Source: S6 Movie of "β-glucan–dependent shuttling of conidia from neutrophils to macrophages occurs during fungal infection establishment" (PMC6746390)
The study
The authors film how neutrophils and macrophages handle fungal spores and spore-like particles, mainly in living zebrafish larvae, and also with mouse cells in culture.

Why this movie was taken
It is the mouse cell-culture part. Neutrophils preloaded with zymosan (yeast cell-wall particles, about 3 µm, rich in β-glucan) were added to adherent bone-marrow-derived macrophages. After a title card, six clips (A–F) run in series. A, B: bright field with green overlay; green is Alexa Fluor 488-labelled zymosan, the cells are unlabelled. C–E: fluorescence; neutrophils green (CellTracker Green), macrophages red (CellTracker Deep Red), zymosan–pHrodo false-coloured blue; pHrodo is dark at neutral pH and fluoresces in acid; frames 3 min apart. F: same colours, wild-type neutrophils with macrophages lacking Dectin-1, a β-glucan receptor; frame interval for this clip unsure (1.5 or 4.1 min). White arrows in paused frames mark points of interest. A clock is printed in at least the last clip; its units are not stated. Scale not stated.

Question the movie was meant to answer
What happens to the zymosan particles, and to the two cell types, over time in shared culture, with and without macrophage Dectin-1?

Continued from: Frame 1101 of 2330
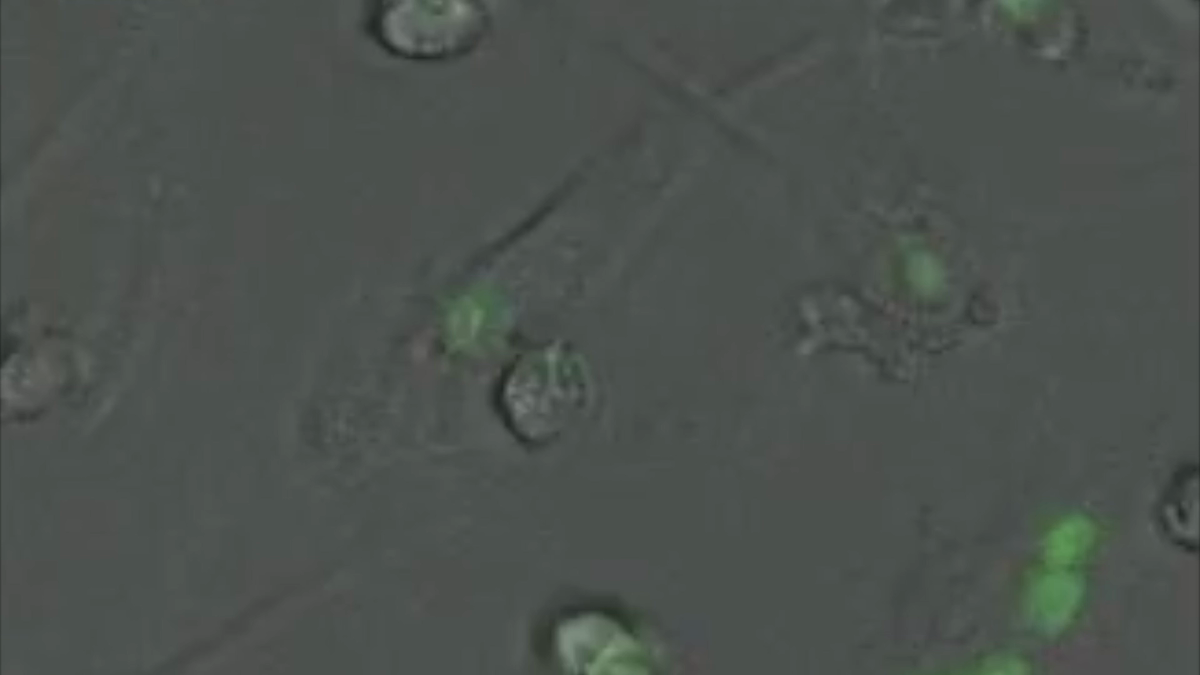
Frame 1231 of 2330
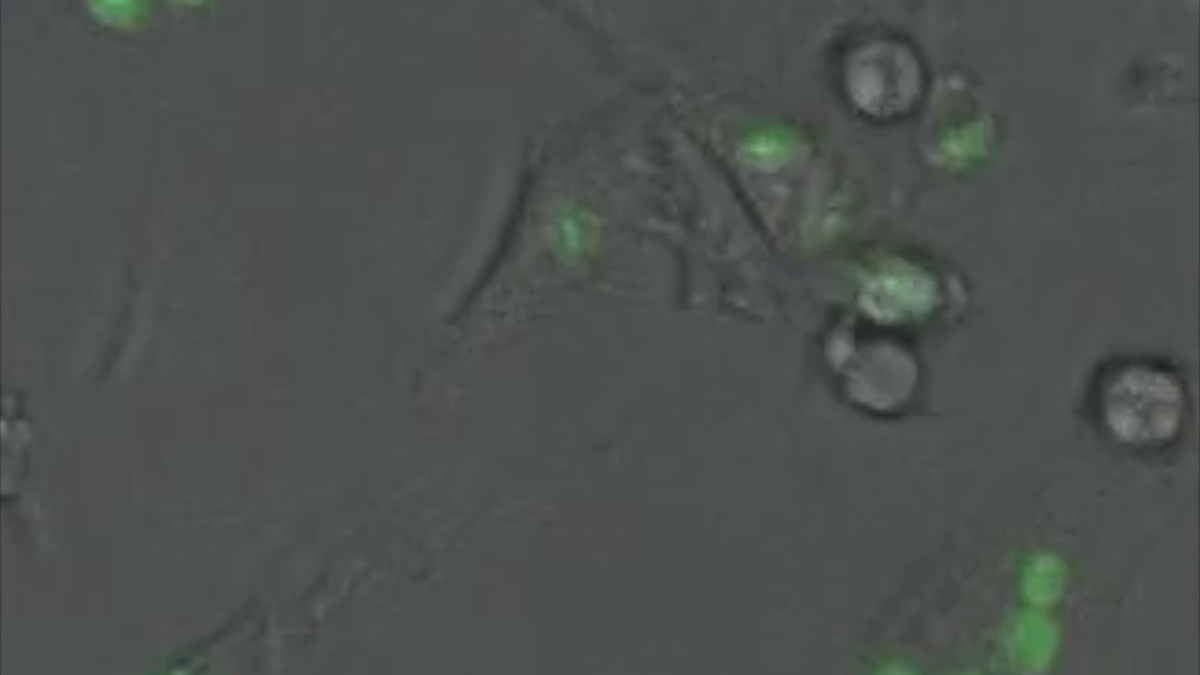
The central macrophage keeps its new zymosan, which argues for stable ownership rather than a passing overlap. It pulls its broad front back into a narrow body, then spreads again toward its neighbours, and the spot retreats with it and then holds its place, as a phagosome would. A loaded neutrophil lies over it briefly early on and soon leaves, with no clear second spot, so contact again does not ensure transfer. The donor, now only faintly labelled, crawls away intact toward the right-hand macrophage and continues to change shape, so it outlives the loss of its cargo for many views.

The right-hand macrophage keeps ruffling and holding its cargo. Later an elongated cell, probably a macrophage carrying its own zymosan, squeezes in along the long process and flattens between the two. A heavily loaded, refractile cell, probably a neutrophil, then settles among them. Their overlap means that the several zymosan spots there cannot be assigned to owners, and no hand-over is resolved.

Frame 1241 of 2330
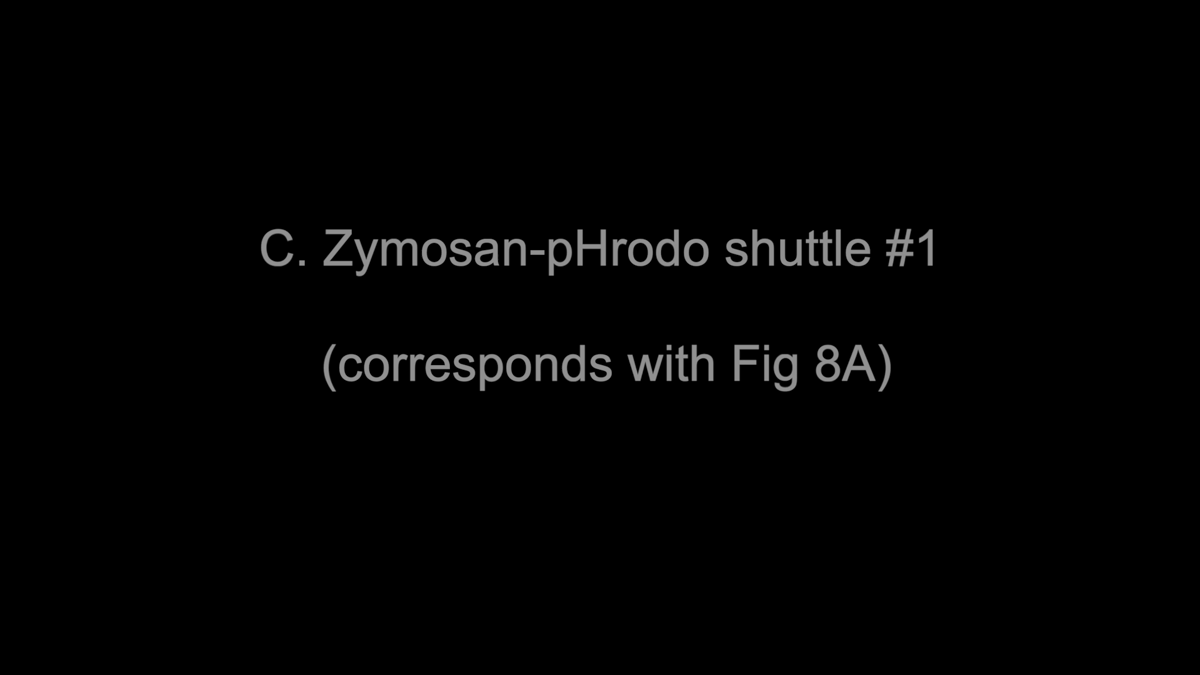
Clip B closes with its hand-over complete: the central macrophage kept its one new zymosan spot, and the faintly labelled donor was still whole. What it left open is how the particle crossed, and how acidic its compartments were. No cells are visible on the card for clip C, so nothing new is known about the neutrophils, macrophages or cargo.

The next clip should settle cell identity, because each cell type carries its own CellTracker dye. That dye also tests the donor: a living neutrophil should keep its CellTracker Green and crawl away, whereas one eaten whole would bring its dye into the macrophage.

Zymosan–pHrodo cuts both ways. A particle expelled into neutral medium should dim, then brighten again as a macrophage phagosome acidifies, while steady brightness would favour a hand-over with little exposure to medium, although 3 min sampling could miss a brief dip. Conversely, signal newly appearing in a macrophage could be an older, previously dim particle acidifying, so only a particle followed out of a neutrophil counts as transferred.

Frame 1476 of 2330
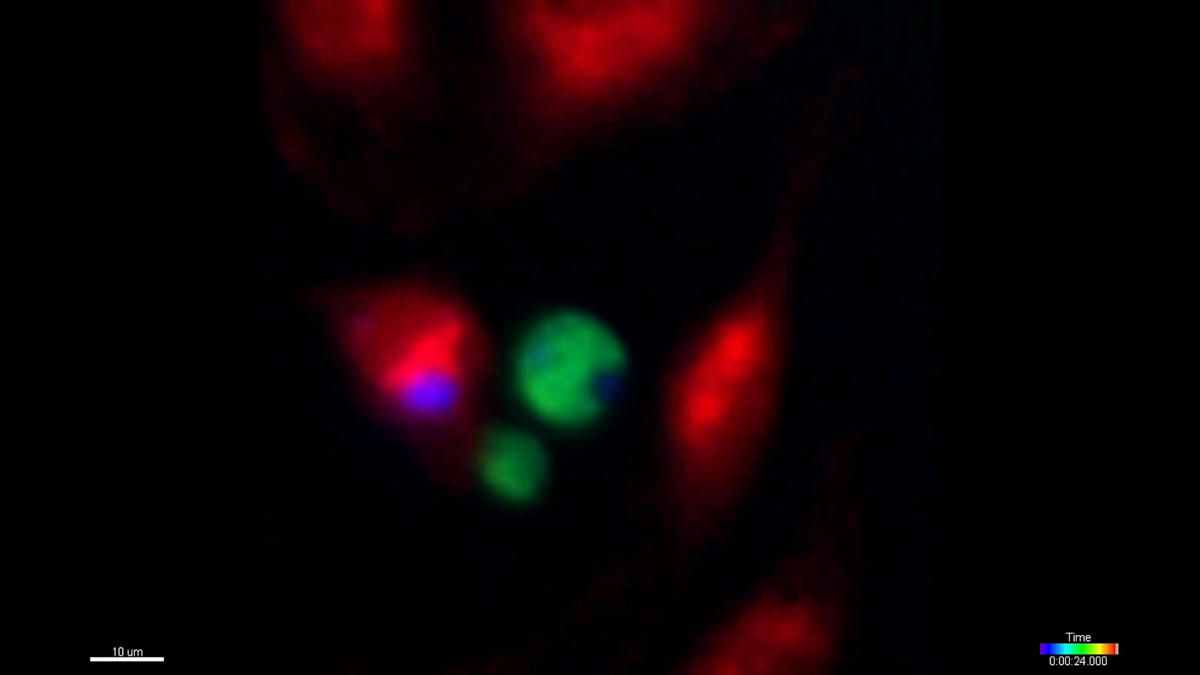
A neutrophil loses a dim zymosan particle at its contact with the macrophage, and the macrophage takes in and acidifies one there. The cells touch from the start, and the neutrophil holds several particles that exclude its CellTracker, all but one nearly dark with zymosan–pHrodo, as in near-neutral phagosomes. At clock 1 a dark particle lies within the neutrophil near the contact; by 2 one sits at its border, outside its dye and against the macrophage. By 4 a dark, dye-free spot lies just inside the macrophage. Its pHrodo signal first shows at 5, reaches about half its final level at 7, and keeps rising to the end. If each unit is one 3 min frame, acidification begins within about 3 min of uptake and is half complete in about 9, consistent with proton pumping and lysosome fusion.

The neutrophil separates, stays round and keeps its CellTracker and a few particles, so it was not eaten whole. Other dim particles also lie outside it, one on the side away from the macrophage, so release is not confined to the contact, and uptake of a particle just expelled remains possible. Exit falls between views.

A smaller neutrophil later touches the macrophage's lower edge, with no evident transfer.

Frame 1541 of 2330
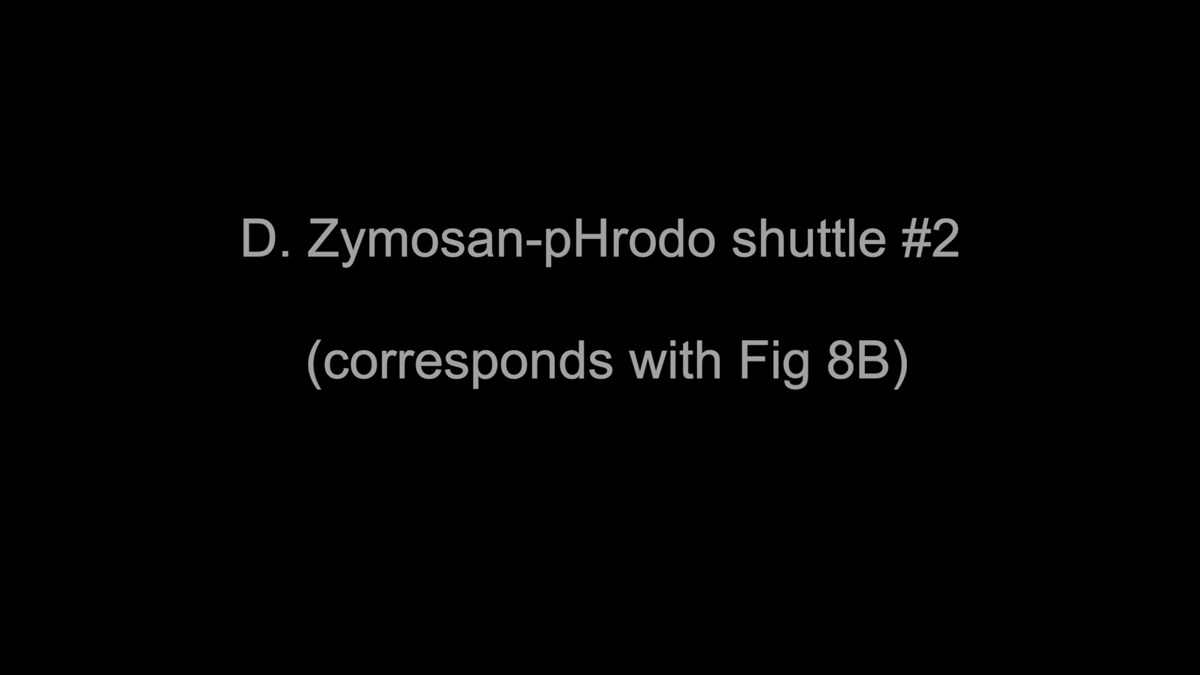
The first pHrodo clip ends with the macrophage holding its acidified zymosan beside an intact, dye-filled neutrophil that still carries dim particles, so any hand-over was partial and did not cost the neutrophil its integrity. No cells are visible on the card for clip D, so nothing new has happened to either cell type.

The 10 µm bar on clip C suggests one refinement: the bright macrophage compartment is about 6–7 µm across, so it may hold a small clump, or blur around one 3 µm particle, rather than certainly a single particle. The presumed donor is large for a mouse neutrophil, about 16 µm wide at first and 13 µm at the end. It may have been swollen by a load it partly lost, though focus and spreading also affect width. Retained CellTracker argues against lysis, but not against early death.

A second example tests repeatability. In clip C a particle went from inside the neutrophil to its border and then into the macrophage in successive views; a donor with a single particle would make that identity firmer.

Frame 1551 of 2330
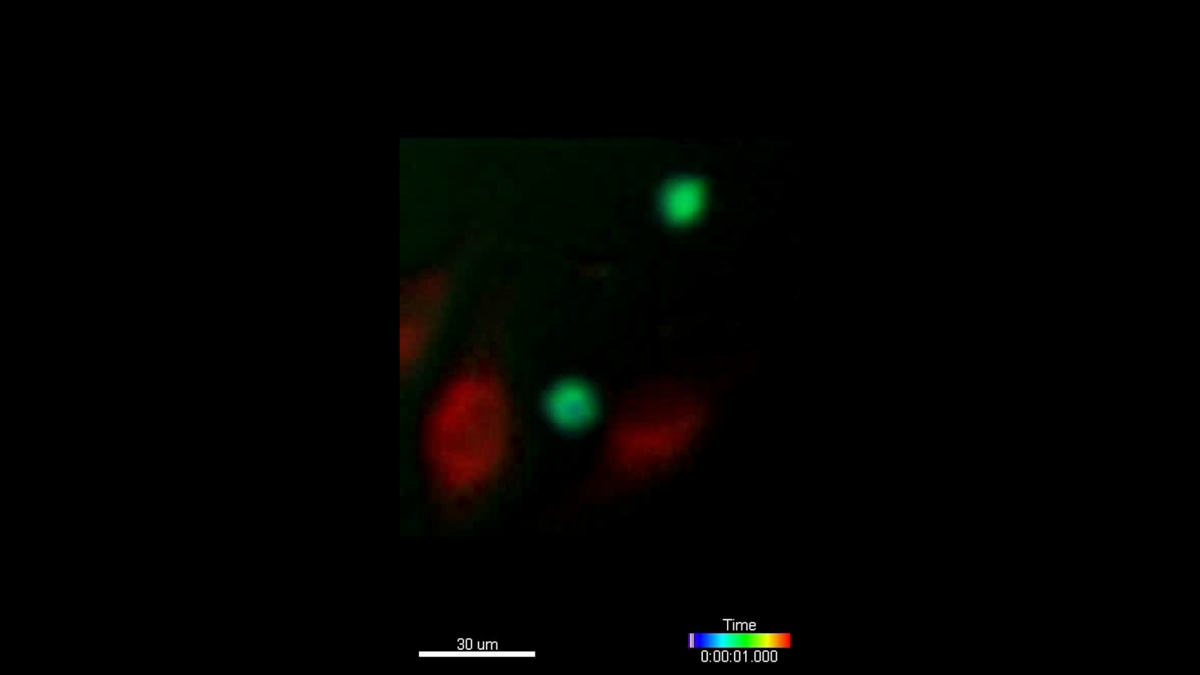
Clip D starts before any visible hand-over: a round neutrophil sits in the narrow gap between two macrophages and carries its own zymosan. Weak zymosan–pHrodo signal lies well inside its CellTracker-filled body, which fits a particle in a phagosome that is only mildly acidic, although a particle resting above or below the cell would look similar. The neutrophil is near the right-hand macrophage without clear contact. A second neutrophil, farther off, has at most a trace of signal along one edge.

None of the macrophages shows zymosan–pHrodo fluorescence, so bright signal gained later would be new. They could still hold particles in neutral compartments, so the gain must be traced to the neutrophil's particle.

Both neutrophils measure roughly 13–14 µm against the 30 µm bar, including blur, so the 15 µm donor in clip C was less unusual than I suggested. Their roundness fits weak adhesion, and their retained dye argues against lysis.

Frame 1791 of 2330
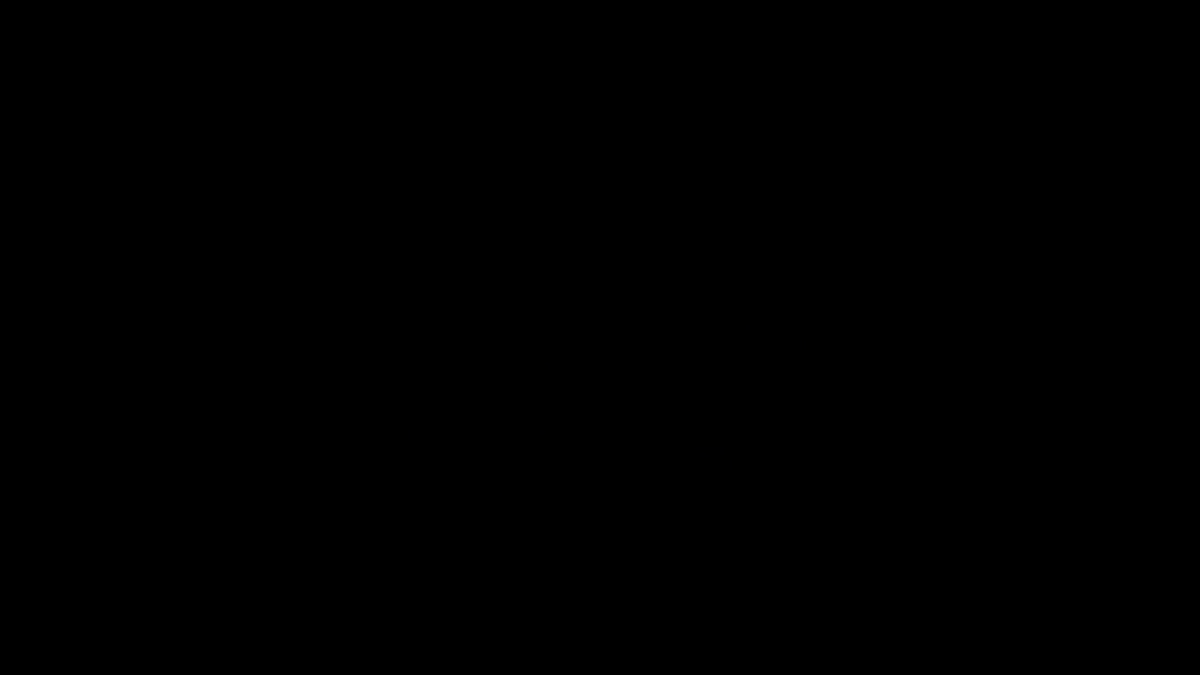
In clip D the right-hand macrophage takes over a zymosan particle from a neutrophil that stays whole, and the exit is nearly caught. The particle, a dye-free space within the neutrophil at clock 3, faces this macrophage at 7; at 8 it makes a notch in the neutrophil's border, half outside the dye. By 9 the notch is gone and weak zymosan–pHrodo signal lies at the macrophage's near edge. If each unit is 3 min, the crossing takes no more than about 3 min. The signal climbs steadily from 10 to about 18, then stays bright to the end at 35, as expected if proton pumps and lysosome fusion acidify the new phagosome over some 25 min while the macrophage draws away.

Brief expulsion and re-uptake remain possible. The neutrophil keeps its dye but shrinks gradually from about 13 to under 10 µm across, with one brief elongation, so it was not eaten whole, though its later health is uncertain. Meanwhile, the left-hand macrophage rounds up, probably loosening its adhesions. From 16 a second, weakly fluorescent zymosan enters from the edge of the field and settles under its lower end, outside dense macrophage dye and without a visible donor, so its owner is unknown. The clip has now ended.

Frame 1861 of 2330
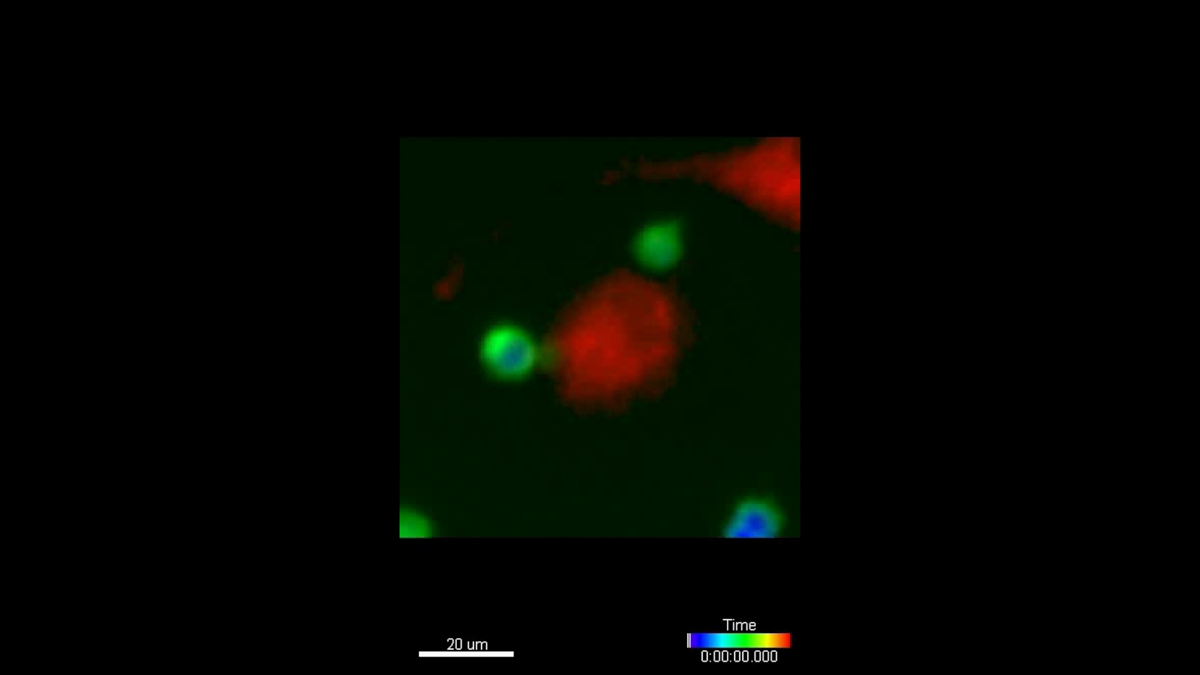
Clip E opens with a neutrophil and a macrophage already joined by contact, before any visible hand-over. The round neutrophil, about 11 µm across, holds zymosan with moderate pHrodo signal inside its CellTracker-filled body, toward the macrophage. A short, faint bridge spans the gap and seems to carry both cells' dyes, so it is probably a neutrophil protrusion meeting the macrophage's thin edge, although blur or a small membrane fragment could look similar. No zymosan–pHrodo signal is evident in the bridge or the macrophage, so bright cargo gained later would be new, or newly acidified.

A second neutrophil lies close to the macrophage's far side with no clear zymosan signal. A third, farther off, holds strongly fluorescent zymosan, which shows that a neutrophil compartment can also become acidic. Brightness alone therefore cannot identify a macrophage phagosome; the dye around the particle must.

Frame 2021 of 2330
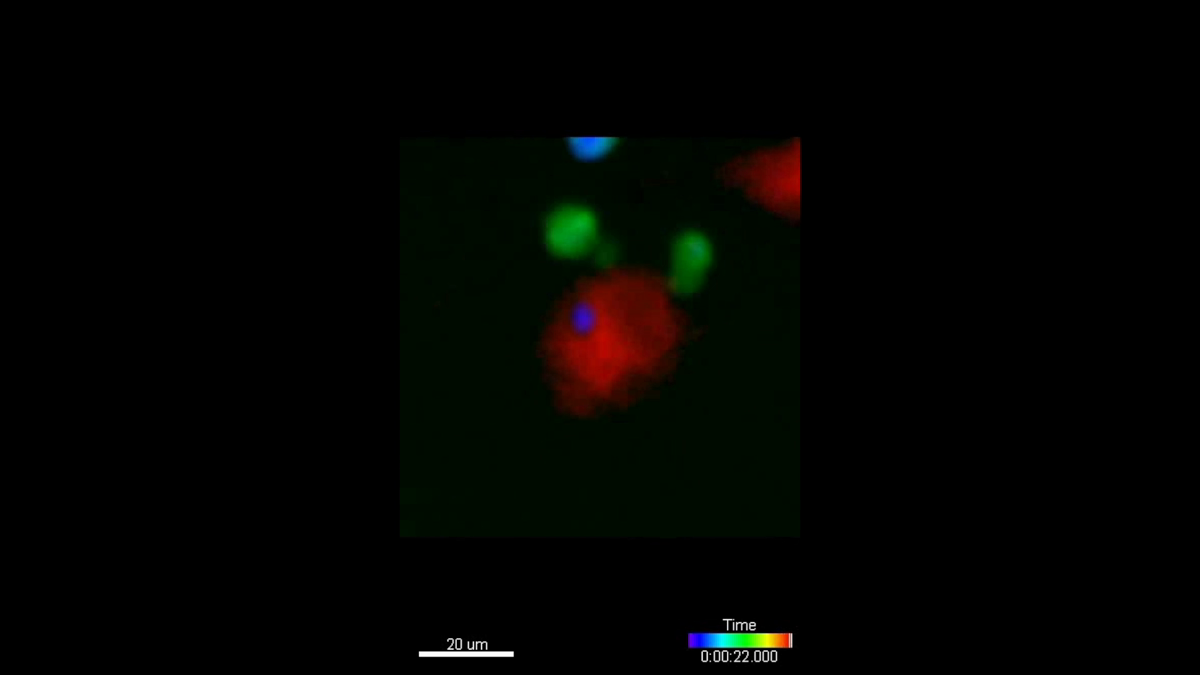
Clip E gives the clearest hand-over so far: between clock 18 and 19, about 3 min if each unit is one 3 min frame, the neutrophil loses its only visible zymosan and the macrophage gains one. The neutrophil first crawls partway around the macrophage with its cargo and stands several micrometres off from about clock 9. At 18 a ring of macrophage dye surrounds the cargo at the neutrophil's near side, absent one view earlier. A thin macrophage process has probably reached across and cupped the particle, though its link to the macrophage body is not visible and acquired membrane could look similar. By 19 the neutrophil has no particle, and a compact spot lies in a notch at the macrophage's near margin. It then moves deeper, excluding macrophage dye as a phagosome would.

The spot was already fluorescent in the donor; it brightens again after 19 inside the macrophage, so further acidification is likely, though focus may contribute. Exit itself falls between views.

The donor stays round and dye-filled. Its short process remained attached while the cells were apart, so the earlier "bridge" was mainly a neutrophil appendage. A second neutrophil presses on the macrophage repeatedly without evident transfer.

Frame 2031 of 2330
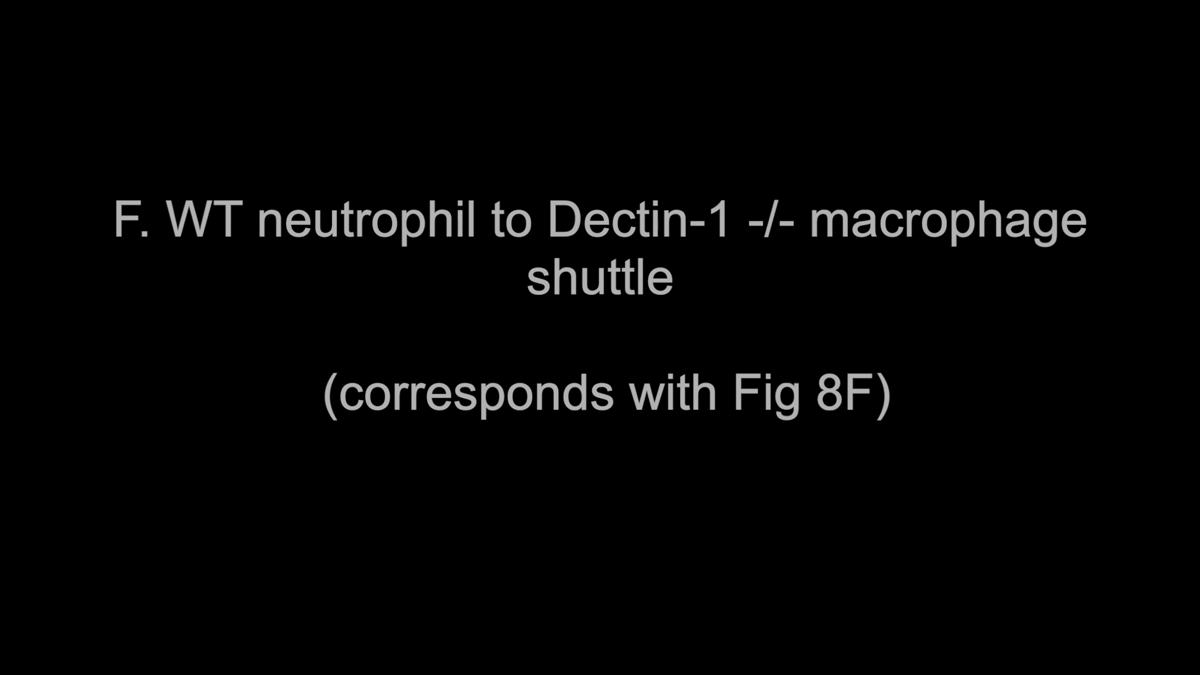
Clip E closes with the macrophage holding its new zymosan and two neutrophils still whole and dye-filled beside it. The neutrophil on the macrophage's other flank shows a faint pHrodo patch, so it may carry some weakly fluorescent cargo of its own. Clip F has shown no cells yet, only its card, so nothing new has happened to either cell type.

The card names a direction, neutrophil to macrophage, and claims a hand-over to a macrophage lacking Dectin-1. The neutrophils are wild type, so their own Dectin-1 is still available, and only the recipient's need is tested. If a transfer is seen, macrophage Dectin-1 is not strictly required. Other receptors for zymosan, or recognition of neutrophil membrane or proteins coating it, could probably substitute. One example cannot show whether transfer becomes rarer or slower without the receptor; that needs counts. Bright pHrodo signal afterward would suggest that acidification can also proceed without it.

